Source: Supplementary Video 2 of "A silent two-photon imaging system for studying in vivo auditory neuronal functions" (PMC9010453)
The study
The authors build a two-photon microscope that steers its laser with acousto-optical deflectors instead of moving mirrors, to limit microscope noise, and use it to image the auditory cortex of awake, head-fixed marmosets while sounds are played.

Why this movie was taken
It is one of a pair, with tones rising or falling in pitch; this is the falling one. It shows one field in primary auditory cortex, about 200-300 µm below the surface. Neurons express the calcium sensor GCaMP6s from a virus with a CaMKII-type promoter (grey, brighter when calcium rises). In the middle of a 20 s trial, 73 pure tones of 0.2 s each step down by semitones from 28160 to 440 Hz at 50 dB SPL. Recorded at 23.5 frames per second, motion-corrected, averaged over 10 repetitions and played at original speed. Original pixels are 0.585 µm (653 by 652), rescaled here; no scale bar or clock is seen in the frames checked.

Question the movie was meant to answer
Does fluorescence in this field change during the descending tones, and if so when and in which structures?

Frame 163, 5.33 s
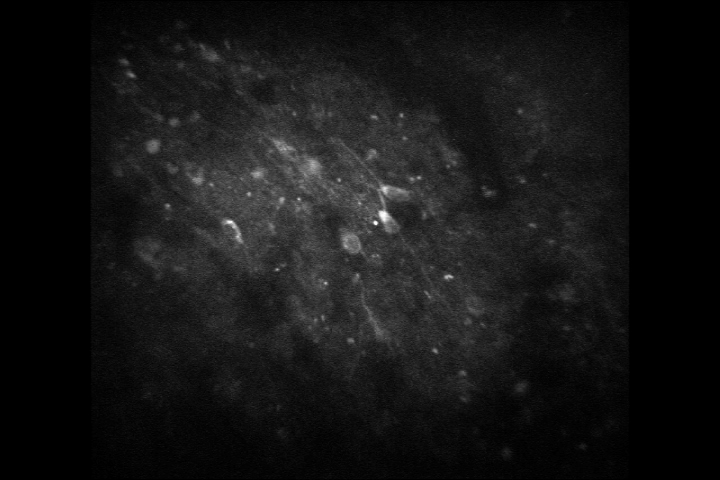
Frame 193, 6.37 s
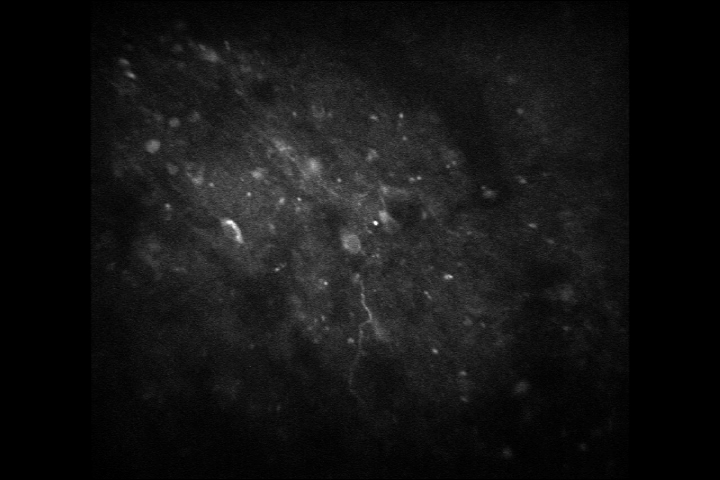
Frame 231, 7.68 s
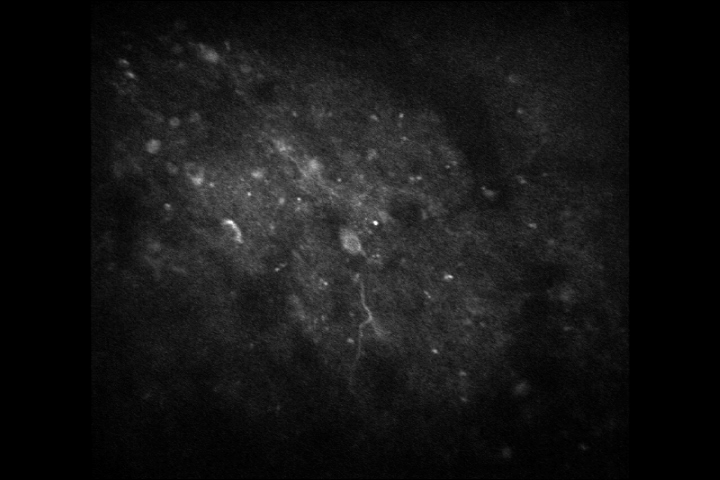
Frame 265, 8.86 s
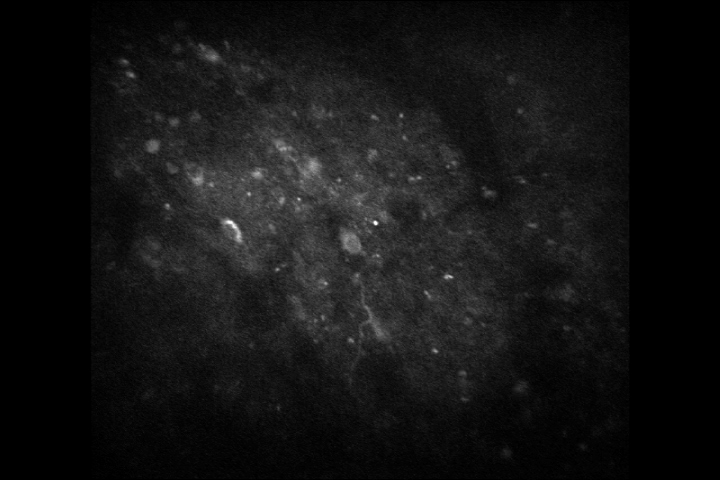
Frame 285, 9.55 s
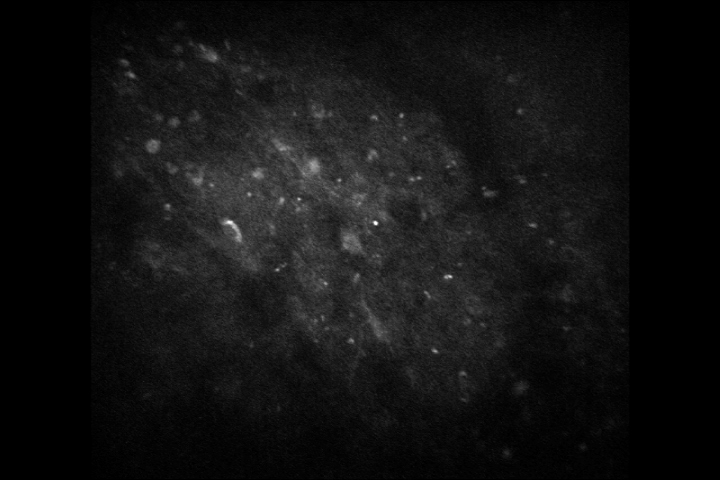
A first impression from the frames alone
A tone-driven forked neurite lights up without a soma and before the neuron it points towards. Seen: a thin winding neurite and side branch emerge at 6.0-6.4 s, strengthen to 35-39% near 8 s and fade by 9.6 s. Its upper end lies just below the ring-shaped neuron, yet that neuron was falling to about 17% when the neurite appeared. No other soma in the plane clearly connects to it. Inference: it is probably an axon, or a dendrite of a cell at another depth, carrying tuned activity into the field. If it belongs to the ring-shaped neuron, the mismatch would mean neurite and soma calcium are dissociated. The notes report that it also activates in the rising movie, so it is unlikely to be a chance event.

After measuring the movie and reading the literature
Sound-driven neurite differs from nearby nerve cell
In monkey auditory cortex one thin nerve fibre lights up to falling and rising tone series at different moments from the cell it seems to point at, most simply because it belongs to another cell preferring slightly higher pitches; the paper already plots both signals.

What could not be tested comes first. There is no depth stack and no single-trial movie, so which cell owns this neurite is inferred. The evidence is one neurite and one ring-shaped cell, in one field, in two ten-trial averages.

The neurite itself is real. In the falling series a thin winding process brightens just after 6 s, holds at about 31-37% above baseline once nearby neuropil is removed, and fades by 10 s. It lights again in the rising series. Residual lateral drift is at most 0.25 px and its width is steady; axial movement was not testable.

The reported fork is an overlap. While the neurite brightens at 6.4-7.2 s, the right prong dims; it is a separate dim cell body. The rising movie is less clean: both are bright at 13.4-14 s, although the body rises first.

The relation to the ring cell is weaker than first written. Its main rise follows the neurite's in the falling series and precedes it in the rising series, in 5 of 5 neurite segments at 3 of 3 background settings. A difference in preferred pitch predicts such a reversal, whereas a fixed lead from neurite to soma does not. Three results go against it. The ring cell already has a shoulder of about half its peak at 3.4-5.5 s in the falling series. Response centroids reverse only with full background subtraction; with less, the neurite is later in both series. And the two signals still correlate at about 0.6. What survives is that they are at very different levels at the same moments: 98% v 31% of peak at 6.5 s falling, 100% v 25% at 13.5 s rising.

The best reading is a process of another cell, not traceable in this plane, preferring roughly 8-10 kHz rather than 6-7 kHz (about 78%). Nearby candidates fit less well: the crossed cell dims as the neurite brightens, a parallel side branch does not follow it, and the best-matching soma has no visible link. Axon or dendrite is untested.

The source paper already contains it. Fig. 3d marks this neurite and the ring cell, and Fig. 3e plots both, apparently as ROI 19 and ROI 12, with single trials. The text says processes responded. Adjacent processes with different tone tuning are known from mouse auditory cortex (PMC5614559), and overlapping foreign dendrites are a recognised trap (PMC6974354). What remains is a caution about reading overlaps, so interest is low.

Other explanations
1. Process of the ring cell with compartment-specific calcium: about 6%. For: a short ring process points at the neurite top, plus (a), (b) and (d) above. Against: near-opposite levels at 6.5 and 13.5 s in the two sweeps.
2. Dendrite of the cell near (380,335): about 6%. For: Fig. 3d draws the line beside it; correlation 0.71 in the rising sweep; active together at 13.4-14 s. Against: it falls as the neurite rises in the falling sweep.
3. Process of the elongated cell near (232,230): about 5%. For: best-matching in-plane soma (0.79 and 0.95). Against: no visible link over ~100 µm.
4. Fine side branch of the bright neuron near (388,219): about 3%. A thin branch runs parallel ~7 px away at 4.2-4.9 s, but branch and soma do not follow (minimum correlations -0.58, -0.11; soma 0.07).
5. Sound-locked focus or movement artefact: about 2%. Lateral drift and width argue against; axial motion untested.

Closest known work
Nearest: PMC9010453 (source; opened): same neurite, same traces. Left over: only the explicit comparison with the ring cell and the overlap that mimics a fork.
PMC5614559 (opened passages): thalamocortical boutons in mouse auditory cortex; neighbours can differ by several octaves. Same: adjacent processes with different tone tuning. Differs: thalamic label, mouse, anaesthetised for the data read.
PMC7269667 (opened passages): local spread of best frequency among somata in ferret and mouse; cites work finding marmoset more orderly than rat. Differs: somata, species.
PMC6974354 (opened passages): in mouse V1 layer 5, almost all tuft events are also in the soma; warns of overlapping dendrites of other neurons. Differs: area, species, layer.
PMC6664352 (opened passages): review of calcium signals by compartment.
PMC8645005, PMC5928246, PMC10020347: search abstracts only.

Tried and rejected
A check segment onset times (4.2-6.0 and 11.25-12.9 s) lacked baseline subtraction, so the half-level was wrong; redone properly in a check, sign then consistent. No propagation claim made. Global-mean regression gave broad regional correlation patterns; local high-pass used instead. Beads at (390,254) did not follow the neurite (-0.64, -0.72) but a dot at (377,255) did (0.79): continuity unresolved. 'Unbranched', claimed in my first version, is withdrawn: only the one reported fork was tested. Single-trial reliability of ROI 19 not readable at figure resolution.

